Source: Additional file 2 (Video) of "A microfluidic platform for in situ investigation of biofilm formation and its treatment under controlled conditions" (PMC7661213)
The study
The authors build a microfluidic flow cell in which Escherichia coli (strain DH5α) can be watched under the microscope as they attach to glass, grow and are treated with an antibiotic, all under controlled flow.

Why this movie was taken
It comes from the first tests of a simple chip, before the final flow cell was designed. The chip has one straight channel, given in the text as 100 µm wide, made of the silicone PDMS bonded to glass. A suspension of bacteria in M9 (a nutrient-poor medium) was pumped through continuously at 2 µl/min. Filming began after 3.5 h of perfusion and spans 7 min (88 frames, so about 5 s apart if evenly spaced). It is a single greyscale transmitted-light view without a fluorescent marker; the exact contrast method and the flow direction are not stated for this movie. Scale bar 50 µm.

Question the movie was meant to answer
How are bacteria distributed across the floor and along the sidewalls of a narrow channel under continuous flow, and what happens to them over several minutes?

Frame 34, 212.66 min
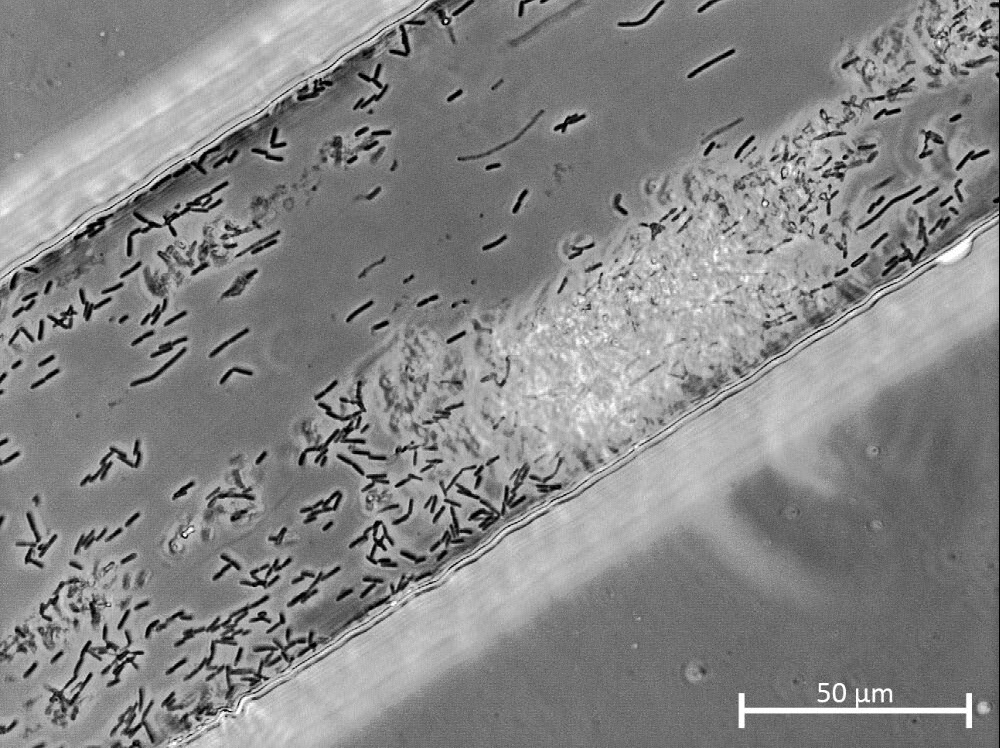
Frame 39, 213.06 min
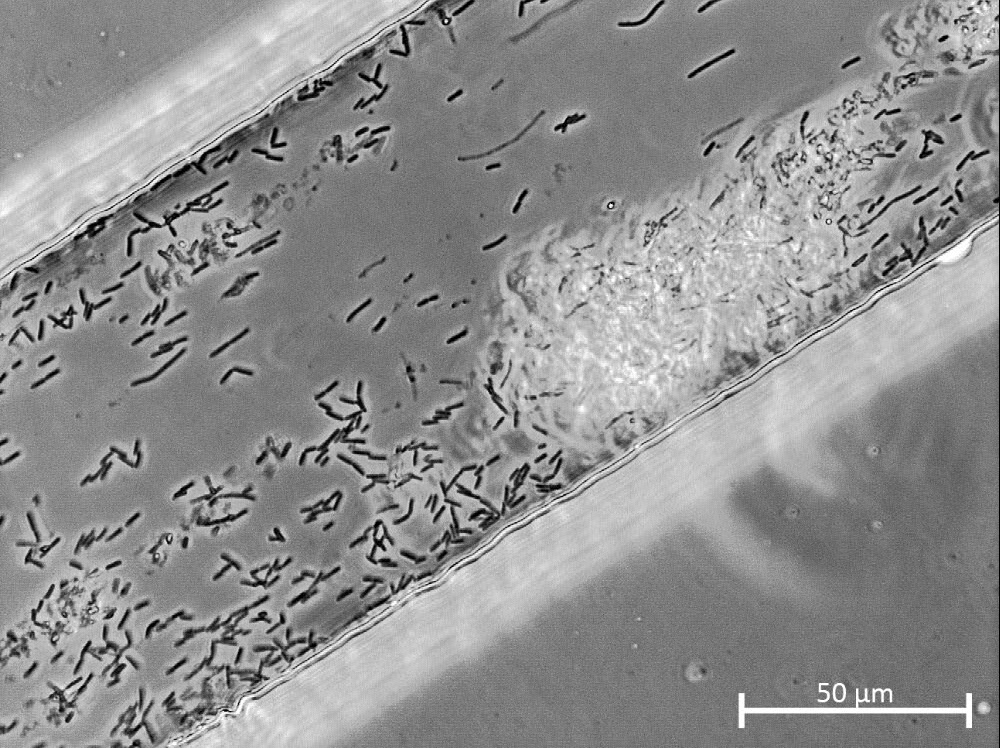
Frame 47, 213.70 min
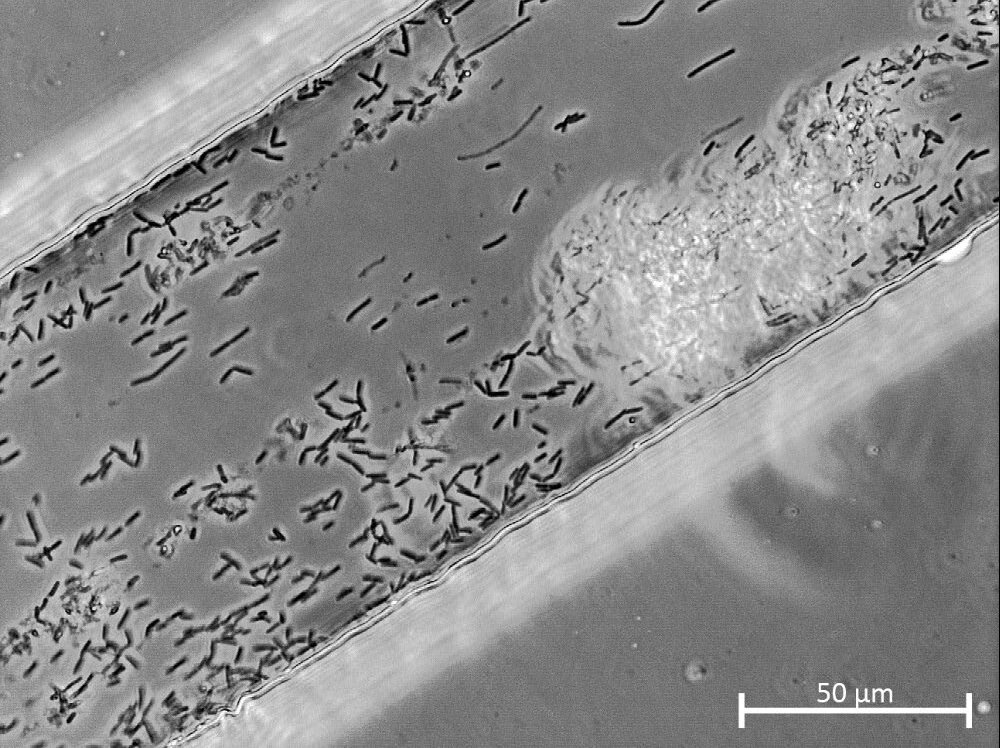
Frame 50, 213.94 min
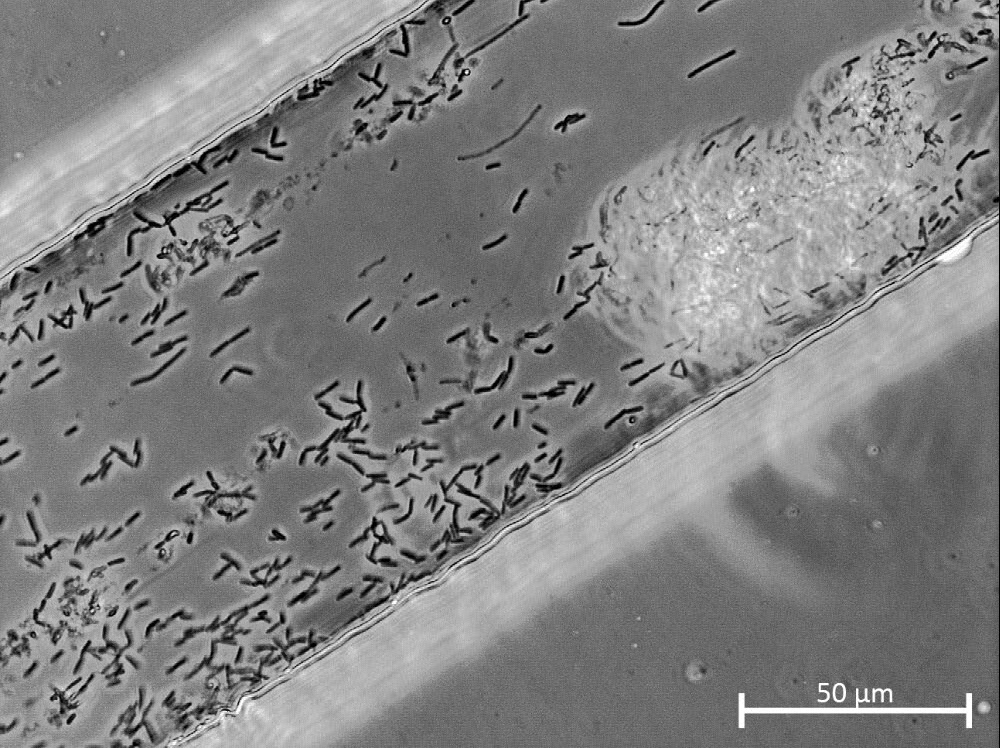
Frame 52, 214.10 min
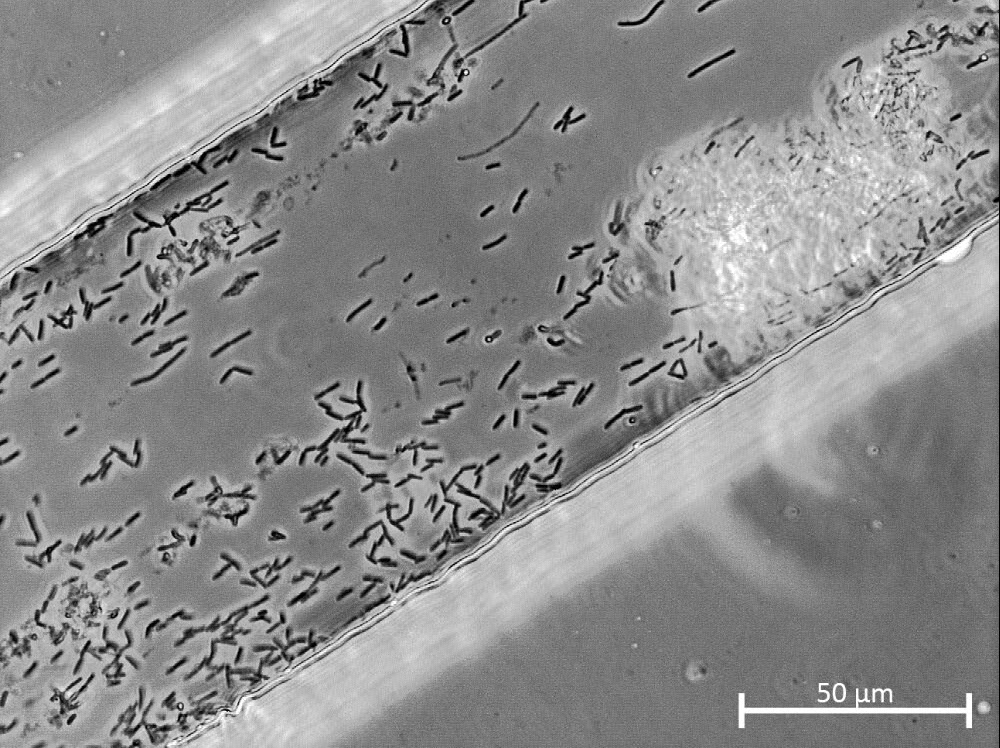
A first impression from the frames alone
The aggregate's bulge is followed within about one frame by a slip of the cluster across the channel, possibly through flow constriction. Seen: the aggregate rounds and swells several micrometres into mid-channel at 213.06 min. By 213.14 min the small group opposite has become a longer string reaching about 15-20 µm farther downstream. Known: at an imposed flow rate, narrowing the open cross-section raises local speed and wall shear. Inference: one biofilm mass could destabilise cells on the far wall without touching them. This is a local alternative to the pump-pulse explanation and could link colonisation of the two walls. Clumps far upstream also moved near this time, which constriction alone does not explain.

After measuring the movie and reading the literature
Bacterial string grows opposite a bulging clump
About ten seconds after a large clump of bacteria bulged on one side of a narrow channel, a small string on the other side shifted a few micrometres and gained many cells, and the pictures fit a drifting clump snagging on that string better than flow squeezed by the bulge.

This rests on one event in one movie, and the decisive tests (beads, pressure, faster frames, depth) cannot be run. The claimed link across the channel is not supported.

In this narrow channel a sidewall mass of E. coli creeps toward the upper right and finally leaves. The first reader proposed that its bulge at 213.06 min squeezed the flow and made a small cluster opposite slip.

Both changes are real: floor-attached rods beside the cluster stay fixed (2 of 2). The description needs correcting. The bulge forms between frames 37 and 38, when the gap at its crown falls from 61.0 to 51.3 µm. The opposite cluster changes only at frame 40, about ten seconds later. What appears is mostly added material: the imaged upper-wall strip gains 191 µm² of textured area while the part upstream loses about 25, and in the cluster window this is the largest of 87 frame steps. Two of five followed templates slip 4.0-4.6 µm; the other three stay or match poorly.

Squeezed viscous flow should act at once. At frames 38 and 39 all five opposite windows move 0.3 µm or less, and a filament suspended in that strip moves no faster than before. The narrowest gap, about 50 µm, is unchanged, and the gap level with the original cluster widens. Delayed yielding stays possible. One later observation leans the other way: when the aggregate left, three of five opposite windows moved back upstream, but so did groups far upstream.

My account has two inferred pieces. The bulge looks like the aggregate's tail letting go: 31 of 46 matched windows behind it on the same side jump upstream, against 0 of 307 in four quiet intervals, while all nine upper-wall windows stay within 0.3 µm. The opposite string then seems to catch a drifting clump. No clump was seen in flight, and material sinking into focus is not excluded. I earlier read one filament as reeled upstream, but its length differs before and after (about 20 against 24-25 µm), so I drop that.

Three of four opposite-cluster episodes (frames 75, 78, 82) do not follow this bulge.

Flocs becoming streamers in under a second are known, as are streamer breakage and recoil. The source paper already invokes narrowing, faster flow and removal, without describing this event in the passages read. Its Fig. S2 image could not be displayed. What remains new is a single, unlinked sequence.

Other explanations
1. Bulge constriction made the opposite cluster slip. For: order and position; a 16-18% narrower gap at x about 700 allows at most about 1.2-fold faster mean flow if the clump filled the channel height and flow rate was held (inference). Also for: when the aggregate left (81->82), 3 of 5 opposite windows moved back upstream by 1.9-2.7 µm, as relief of a constriction would do; but 4 of 4 far-upstream upper-wall windows and 24 of 42 same-side windows also moved upstream, so that was not local. Against: viscous flow adjusts at once, yet at 37->38 the 5 opposite windows moved 0.0-0.3 µm and at 38->39 all 5 moved 0.0; the suspended filament moved +0.1 and +0.3 µm, against +0.3 in the interval before; pure slip fails the mass balance. Delayed yielding remains possible. About 0.15.
2. Flow-wide pulse. Fits 77->78 (51 of 72 same-side windows downstream, plus opposite-wall movement) and 81->82. Against at f38-40: the same side jumps at f38 while 9 of 9 upper-wall windows stay within 0.3 µm. About 0.1.
3. Out-of-focus material sinking into focus instead of arriving: fits the gain in texture and the blurred filament nearby; not tested, one focal plane. About 0.2.
4. Aggregate debris crossing to the far wall: laminar flow would carry it downstream (inference). About 0.03.
5. Drift or splice: excluded by control rods and lasting cells, under 0.02.
Rivals overlap, so the numbers need not sum to 1.

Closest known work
Nearest: PMC4538384 (passages opened). Same: a drifting floc attaches and becomes a streamer in under a second, and streamers later gain mass from the fluid. Differs: micropillars and beads; here, by inference, a clump joining an existing E. coli string near a sidewall. PMC7661213 (passages opened): same movie, general narrowing-speed-shear-removal argument; differs in not describing this event. PMC4997318 (passages opened): streamers neck, break locally and recoil elastically when flow stops; here the recoil is seen beside a moving aggregate without shown flow stop. PMC9380405 (passages opened): streamers and wall shear; no cross-channel coupling in those passages. PMC9544383 and PMC11735801: search abstracts only. Left as new: only this single description of a tail release followed ~10 s later by growth of a string opposite; no shown link. Searches of titles and abstracts found no paper timing one wall's bulge against another wall's slip.

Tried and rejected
Slip alone: rejected by the mass balance. Fixed-background edge trace: failed when brightness changed, redone per frame, still unstable in some frames. Templates inside the aggregate and one featureless control patch: low r, not used. Global pulse at f38: rejected by 9 of 9 still upper-wall windows. My own earlier argument that one filament was reeled upstream: dropped because lengths differ, about 20 against 24-25 µm. Positive control: the same measures pick up the visible slips at f75, 78 and 82.

